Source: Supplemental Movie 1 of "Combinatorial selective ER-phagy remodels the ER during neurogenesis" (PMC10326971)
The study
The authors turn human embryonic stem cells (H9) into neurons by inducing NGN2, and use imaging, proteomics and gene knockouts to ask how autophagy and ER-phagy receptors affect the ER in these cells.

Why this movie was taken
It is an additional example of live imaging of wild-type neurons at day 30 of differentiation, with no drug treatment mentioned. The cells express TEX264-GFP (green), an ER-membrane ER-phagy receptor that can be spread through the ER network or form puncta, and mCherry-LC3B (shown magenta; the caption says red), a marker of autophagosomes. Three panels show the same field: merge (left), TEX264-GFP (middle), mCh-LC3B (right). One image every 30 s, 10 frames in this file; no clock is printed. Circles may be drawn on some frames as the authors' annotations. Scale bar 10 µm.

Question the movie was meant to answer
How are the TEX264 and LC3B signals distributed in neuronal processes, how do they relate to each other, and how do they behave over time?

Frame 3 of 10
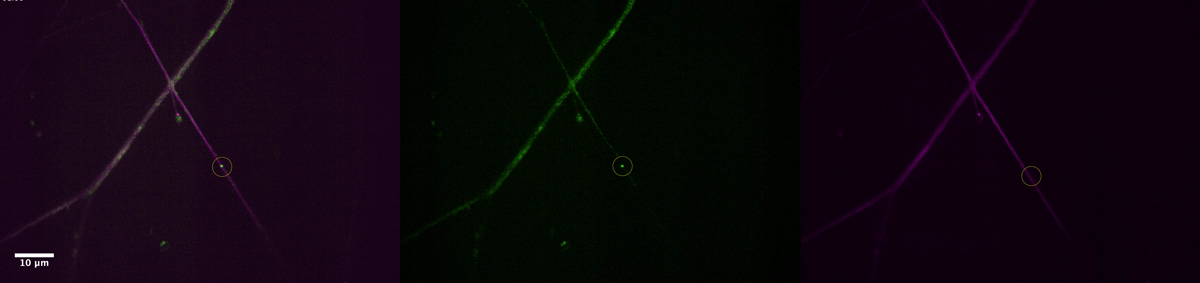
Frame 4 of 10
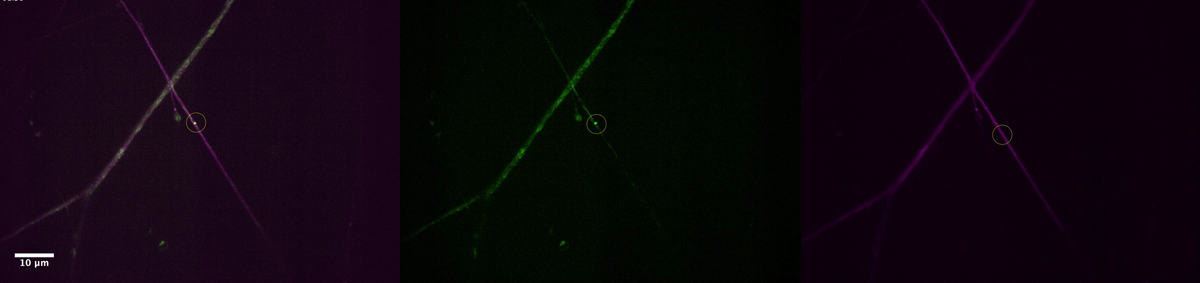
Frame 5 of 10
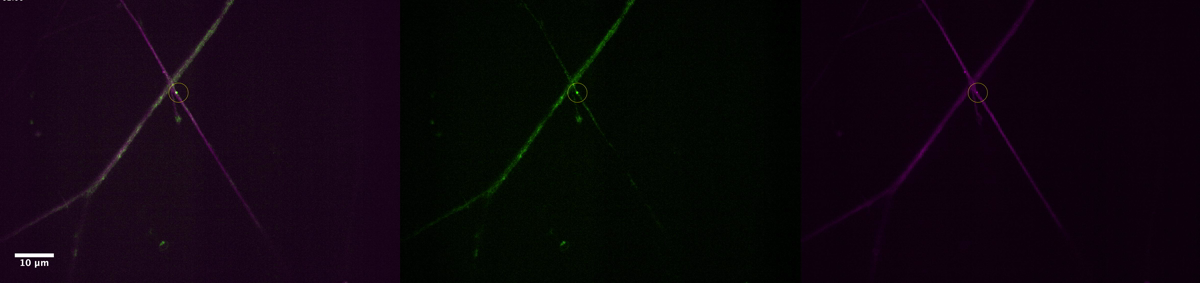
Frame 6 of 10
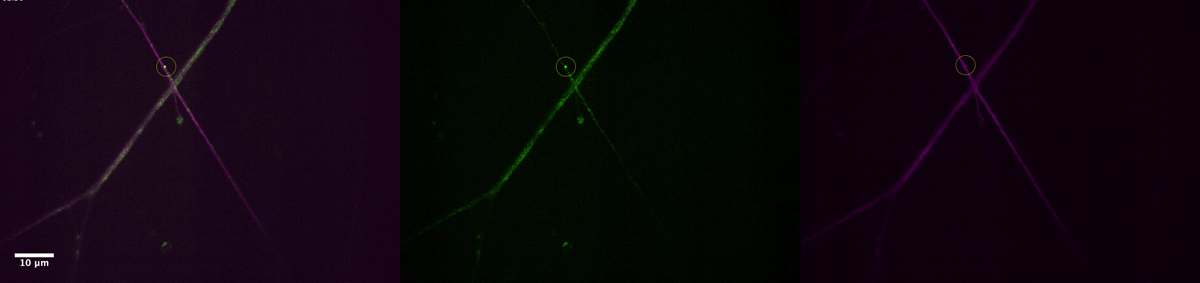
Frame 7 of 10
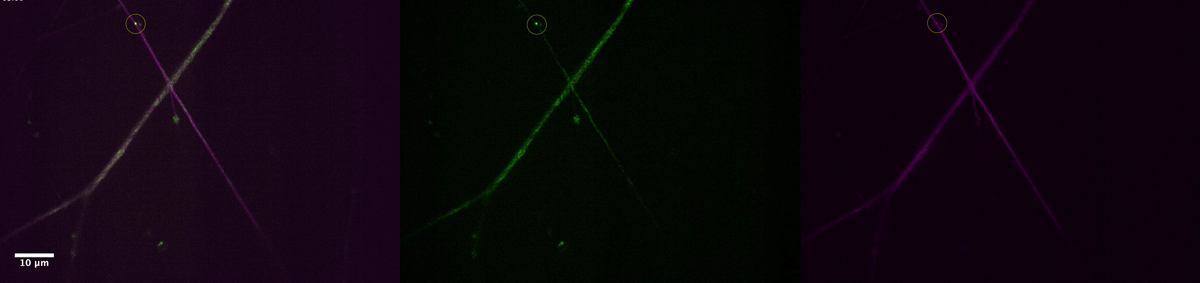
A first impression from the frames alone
The TEX264-rich carrier shows a resolvable LC3B dot only partway through its run. Seen: the compact TEX264 body has no distinct LC3B dot in frames 3-4, and the authors' LC3B circles there sit about 3 µm behind it. In frames 5-7 a coincident LC3B dot travels with it. Known: LC3B is lipidated onto forming autophagosomes, and TEX264 binds LC3. Inference: a TEX264-rich ER piece may gain LC3B, or meet and fuse with an LC3B organelle following closely behind, while already under motor transport. That would differ from transport starting only after the autophagosome is complete. Duller explanations are focus, masking by cytosolic LC3B, and a lag between channels. A constant lag fits poorly, because the signals coincide in frame 7 after an interval about as fast as the one before frame 4.

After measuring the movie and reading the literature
Late LC3 gain on ER carrier not supported
One moving piece of ER seemed to gain the autophagosome marker LC3 partway along a nerve process, but the weak LC3 signal on it showed no measurable step between early and late frames, and the circles behind it that suggested otherwise mark spots with no LC3 dot.

The question is whether a piece of ER rich in TEX264 starts travelling along a neuronal process before it carries LC3, reversing the usual order in which an autophagosome forms first and is then moved. The decisive tests (raw two-colour data, channel order, many carriers, LC3-binding mutants) cannot be run here: this is one carrier in five compressed frames.

The carrier is real and moves at 0.26-0.43 µm/s, like the paper's median of 0.297 µm/s. The reader was right that the LC3 circles in frames 3 and 4 lie 3.2-3.5 µm behind the TEX264 circles and coincide later.

The supposed switch is not seen. At the displaced circles there is no LC3 excess (2 of 2 frames: +0.5, -1.3), while the strongest nearby LC3 signal lies on the TEX264 body. Averaged, the excess is 9.8±2.0 in frames 3-4 and 11.2±1.7 in frames 5-7. Frame 5, which the reader counted as LC3-positive, is as weak as frame 3; frame 4 is as bright as frame 7. A follower that fuses, or a channel lag, would put LC3 behind the body in the early frames, and none is found.

Several measurements limit this. If the full green leakage bound is subtracted, frame 3 falls to z 1.9, frame 4 to z 2.8 and frame 5 to z 0.9. Drawing the same circle on carrier-free frames and recompressing can produce up to 6.5 (frame-3 geometry) or 11.5 (frame-4 geometry), against measured 6.2 and 13.5. Frame 6 is brighter, giving a late-minus-early z of 1.55, which disappears without it (-0.44). So LC3 in the first two frames is likely, not proven, and a two-fold rise cannot be excluded.

In the other two movies, 8 of 8 FAM134C positions and 6 of 6 frames of one TEX264 punctum were LC3-positive, but the authors chose those as double-positive.

The paper presents such objects as co-trafficking TEX264/LC3 structures, and Fig. 2h shows equally faint LC3 dots on a bright process; Extended Data Figs 2 and 3 add no LC3 timing on a moving carrier. Axonal ER co-trafficking with LC3 autophagosomes, and LC3 recruitment to axonal ER, were already published in 2021 (PMC7837115); the final version of this study adds ER tubules inside axonal autophagosomes.

I conclude that late LC3 gain is not supported. A faint LC3 dot on a bright process plus two displaced circles is the most likely source of the impression (about 75%); why the circles are displaced is inferred, not shown.

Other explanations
1. Real LC3 gain during transport: about 6%. For: f3 is marginal, f6 is highest, late-early z 1.55. Against: f5 is as low as f3, f4 as high as f7, and without f6 the difference vanishes (z -0.44).
2. Separate LC3 organelle about 3 µm behind that fuses: about 2%. Against: +0.5 and -1.3 at the circle centres; an undetectably dim one is not excluded.
3. Channel lag: about 4%. An 8 s lag at 0.43 µm/s would give about 3.4 µm. Against: no LC3 peak is displaced backwards in f3-4, and f7 coincides after an equally fast step. Acquisition order was not found in the passages read.
4. LC3 dot wholly bleed-through or codec, at least in f3-5: about 13%. For: bleed-corrected f3 and f5 are below z 2 and ring-only compression noise is comparable. Against: f6 (z 5.2) and f7 (z 3.2) exceed it; GFP puncta on the same process show LC3 +0.2 (n=18 points, four-fold dimmer). This would leave early LC3 unmeasurable, not absent.
5. Focus or brightness changes: can add to any of these; not testable in the display data.

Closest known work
PMC7837115 (opened at matching passages) is nearest outside the source: axonal ER (DsRed-KDEL) co-traffics with GFP-LC3b autophagosomes in hippocampal axons, most but not all LC3 carriers contain ER, and endogenous LC3 is recruited to axonal tubular ER after VPS34-inhibitor washout. Same: ER plus LC3 moving together in axons. Differs: luminal ER marker, not TEX264; in the passages read, no LC3 gain on a carrier already moving.
PMC10940164 (opened at matching passages): published version of the source; TEX264/LC3 co-trafficking, ER tubules inside 21 of 37 autophagosomes.
PMC10326971 (opened at matching passages): source preprint.
PMC11455771 (opened at matching passages): APache co-transports with LC3; not ER cargo.
Left as new: nothing established. A gain of LC3 on an already moving TEX264 carrier is not described in the passages read, but it is not shown here either.

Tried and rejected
Merge-panel blue signal as evidence for LC3: rejected, 4:2:0 compression of green alone simulates it. Unmasked profiles gave false LC3 peaks at circle edges. Automatic circle finding in media-8 failed, so positions were read by eye and then peak-fitted. My first statement that circle ringing is excluded was too strong: recompressed ring controls weaken f4 and f3. f5 (crossing, another LC3 dot at y=71) and f6 (second dot near y=45) have contaminated baselines.

